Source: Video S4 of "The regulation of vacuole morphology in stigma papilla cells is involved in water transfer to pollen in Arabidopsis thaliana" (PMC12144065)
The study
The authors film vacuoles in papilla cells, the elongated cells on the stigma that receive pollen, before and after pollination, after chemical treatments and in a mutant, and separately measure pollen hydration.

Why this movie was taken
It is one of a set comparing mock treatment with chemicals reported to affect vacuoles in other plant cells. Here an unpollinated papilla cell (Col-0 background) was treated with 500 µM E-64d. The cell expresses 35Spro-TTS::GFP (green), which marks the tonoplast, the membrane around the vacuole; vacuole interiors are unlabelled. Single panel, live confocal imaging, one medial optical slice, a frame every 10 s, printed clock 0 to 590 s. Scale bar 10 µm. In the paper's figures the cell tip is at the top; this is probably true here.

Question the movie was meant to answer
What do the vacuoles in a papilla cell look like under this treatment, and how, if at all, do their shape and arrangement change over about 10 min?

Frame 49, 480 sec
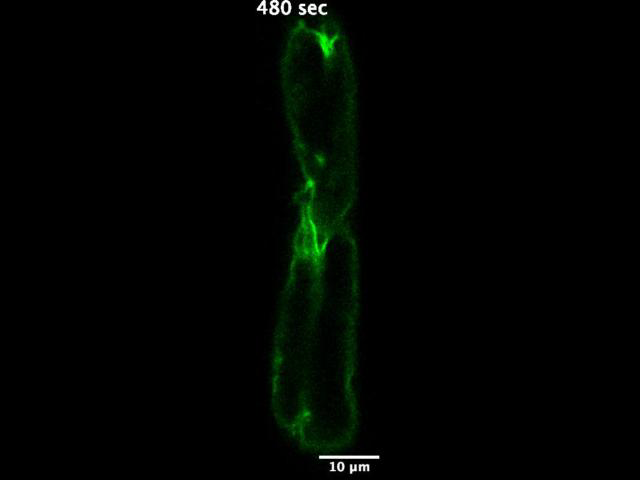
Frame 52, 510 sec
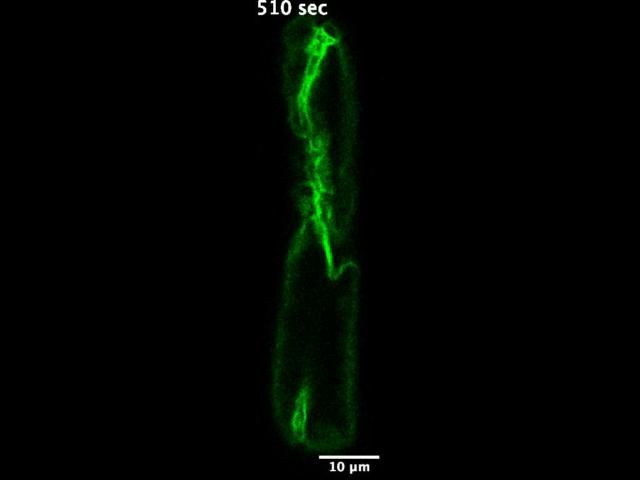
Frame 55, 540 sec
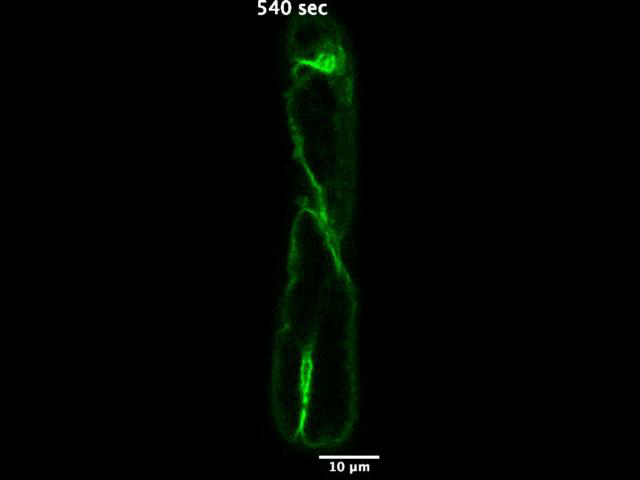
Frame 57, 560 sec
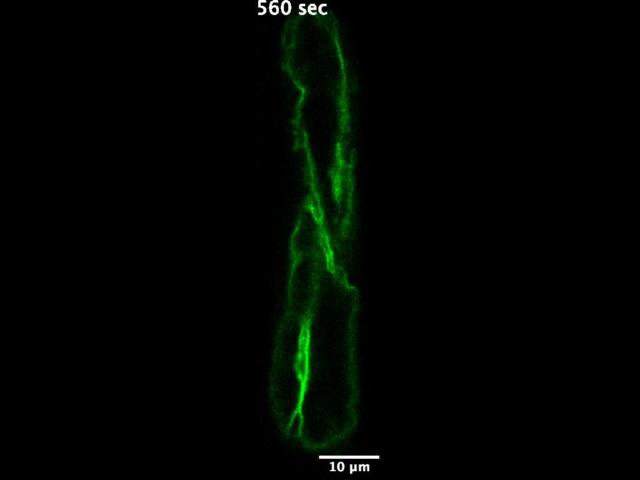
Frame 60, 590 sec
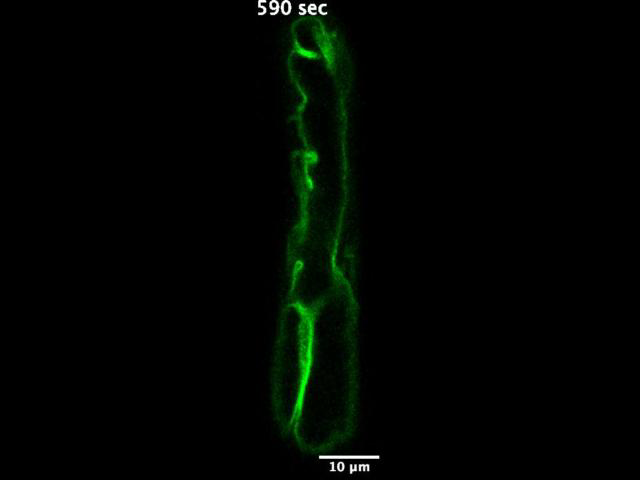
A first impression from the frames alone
The tip lumen's tonoplast crumples while the lower lumen's stays smooth. Seen: from about 540 s, and clearly at 570-590 s, the lining on one side of the tip lumen becomes wavy with small knobs and shifts inward, and the lumen narrows to about 7 µm from about 10 µm at the start. In the same frames the lower lumen keeps a smooth, rounded outline. Inference: the tip vacuole has surplus membrane or has lost volume, while the lower one stays taut. Two neighbouring lumens in different mechanical states would argue that they are separate vacuoles, or are joined only narrowly, and that water or cytoplasm is being redistributed locally. In a cell that supplies water to pollen from its tip, local slackening of the apical vacuole would be physiologically interesting. A focus shift near the apex could mimic the narrowing, but would less easily produce the waviness.

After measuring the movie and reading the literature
Tip vacuole narrows and wrinkles on one side
In the last 40 seconds of this one film the vacuole at the cell tip narrows in the imaged slice and one of its two sides turns wavy, but this is probably the ordinary repeated reshaping of vacuoles in stigma cells, and the film cannot show whether the vacuole lost water or tension.

What would settle this could not be run: the film is one slice with one marker, so volume, tension, actin and continuity of the lumens are untested. The claim kept is narrow: in 1 cell, in one episode, the tip lumen narrowed and one of its sides was wavy in 3 of the last 4 frames.

The tip lumen falls from 10-11 µm in most sampled frames to 6.5-7.8 µm at 550-590 s, while the lower outline stays near 12 µm. The left tip lining reaches 0.22-0.26 µm rms at 560, 580 and 590 s, against 0.09-0.15 for lower linings; at 570 s it is 0.11. The other side of the same lumen is 0.10-0.17. Two tracing methods agree.

The mechanical reading fails on what can be seen. A slack vacuole would be expected to wrinkle on both sides; here the side with knobs and tubules does. The smooth comparison lining is pressed against the wall. The lumens are not stable bodies: a septum crosses the tip until 550 s, is absent at 560 s and another is present at 590 s, and the junction with the lower part shifts so that the tip lumen seems to lengthen. The lower window is itself rough at other times. In tobacco cells, cavities that look separate in 2D were joined in 3D (PMC1190192).

Narrowing is ordinary: the tip ratio is below 0.62 in 33 of 60 frames untreated and 23 of 60 mock, against 8 of 60 here. Waviness is less well matched. By eye a clear look-alike is in 1 of 5 other films (S1). The automatic count of one-sided roughness goes partly against my reading, since the calm pollinated film scores highest (9 of 60); those examined are folds and septa. Wortmannin also scores 9 of 60 for narrowing. I therefore do not claim that the counts follow remodelling. Focus change may contribute, though the wavy lining is sharper, not blurrier.

The source paper reports repeated constriction and fusion, and stacked tubules under E-64d. Fig. 2c stops at about 540 s. Supp. Fig. S1b shows actin along vacuole borders in another cell, which makes pulling or pressing by strands plausible but unproven here. Ordinary repartitioning is the best explanation (about 75%); slackening, fusion surplus and focus remain minor rivals. What is new is a small descriptive detail.

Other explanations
1. Tip vacuole slack or losing water, lower one taut (first reader), about 8%. For: narrower and wavier in frames 57, 59, 60 (3 of 4). Against: smoother opposite side of the same lumen; frame 58 nearly straight; apparent lengthening; the smooth reference lies against the wall and is no test of tension. Volume and tension untested.
2. Fusion leaving surplus membrane, about 8%, 1 event. For: septum at y about 75 in frame 56 is absent in 57, and an inward kink lies near it at y about 92. Against: the septum may have left the plane; other kinks lie lower.
3. Focus or tilt as main cause, about 9%. For: single slice; outer tip edge falls by up to about 1 µm. Against: left lining is sharper, FWHM 1.25-1.67 µm in frames 57-60 against 2.5-2.6 in frames 25, 31 and 43; lower outline steady. A rough chord calculation needs about 4 µm of shift. Not excluded as a contribution.
4. Lateral drift, repeated frames, bleaching: not responsible.
5. E-64d-specific effect: not supported; one treated cell, and narrowing occurs untreated and mock. Separateness of lumens: untestable in 2D.

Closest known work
Nearest: PMC12144065 (source, opened): same cell, repeated constriction and fusion, stacked tubules, actin at borders in another cell. New here: only the description and measurement of one-sided waviness in 3 frames of 1 cell.
PMC1190192 (passages opened): GFP tonoplast in tobacco suspension cells; folds on plasmolysis; cavities that look separate in 2D are connected in 3D. Same: folded tonoplast and a caution against reading a 2D border as separate vacuoles. Differs: cell type, imposed osmotic stress.
PMC10175559 (passages opened): guard-cell vacuoles fragment, connect and fuse, with 3D volumes; no lining roughness in the passages read.
PMC10659295 (passages opened): guard-cell fusion model; background.
PMC4411111 (abstract only): vacuole bulbs and transvacuolar strands.
Iwano et al. 2007 not opened; known only through the source paper.

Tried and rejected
Unconstrained ridge tracing jumped onto septa: values not used. Watershed areas over-segmented: used only for positions and as rough context; hand-summed tip area about 250-260 µm² in frames 53-55, 200-230 in 56-59, up to about 300 in frame 60 if the region above the junction belongs to it. Tip apex position: hidden by the clock. Whole-movie automatic counts in 5 films: they recover frames 57 and 60 but miss 59 and also flag 54, and cannot tell waviness from folds, septa or blobs; so they test how common narrowing is better than waviness. My earlier statement that wortmannin shows no narrowing is withdrawn: 9 of 60 frames fall below the ratio, probably because blobs capture the trace.

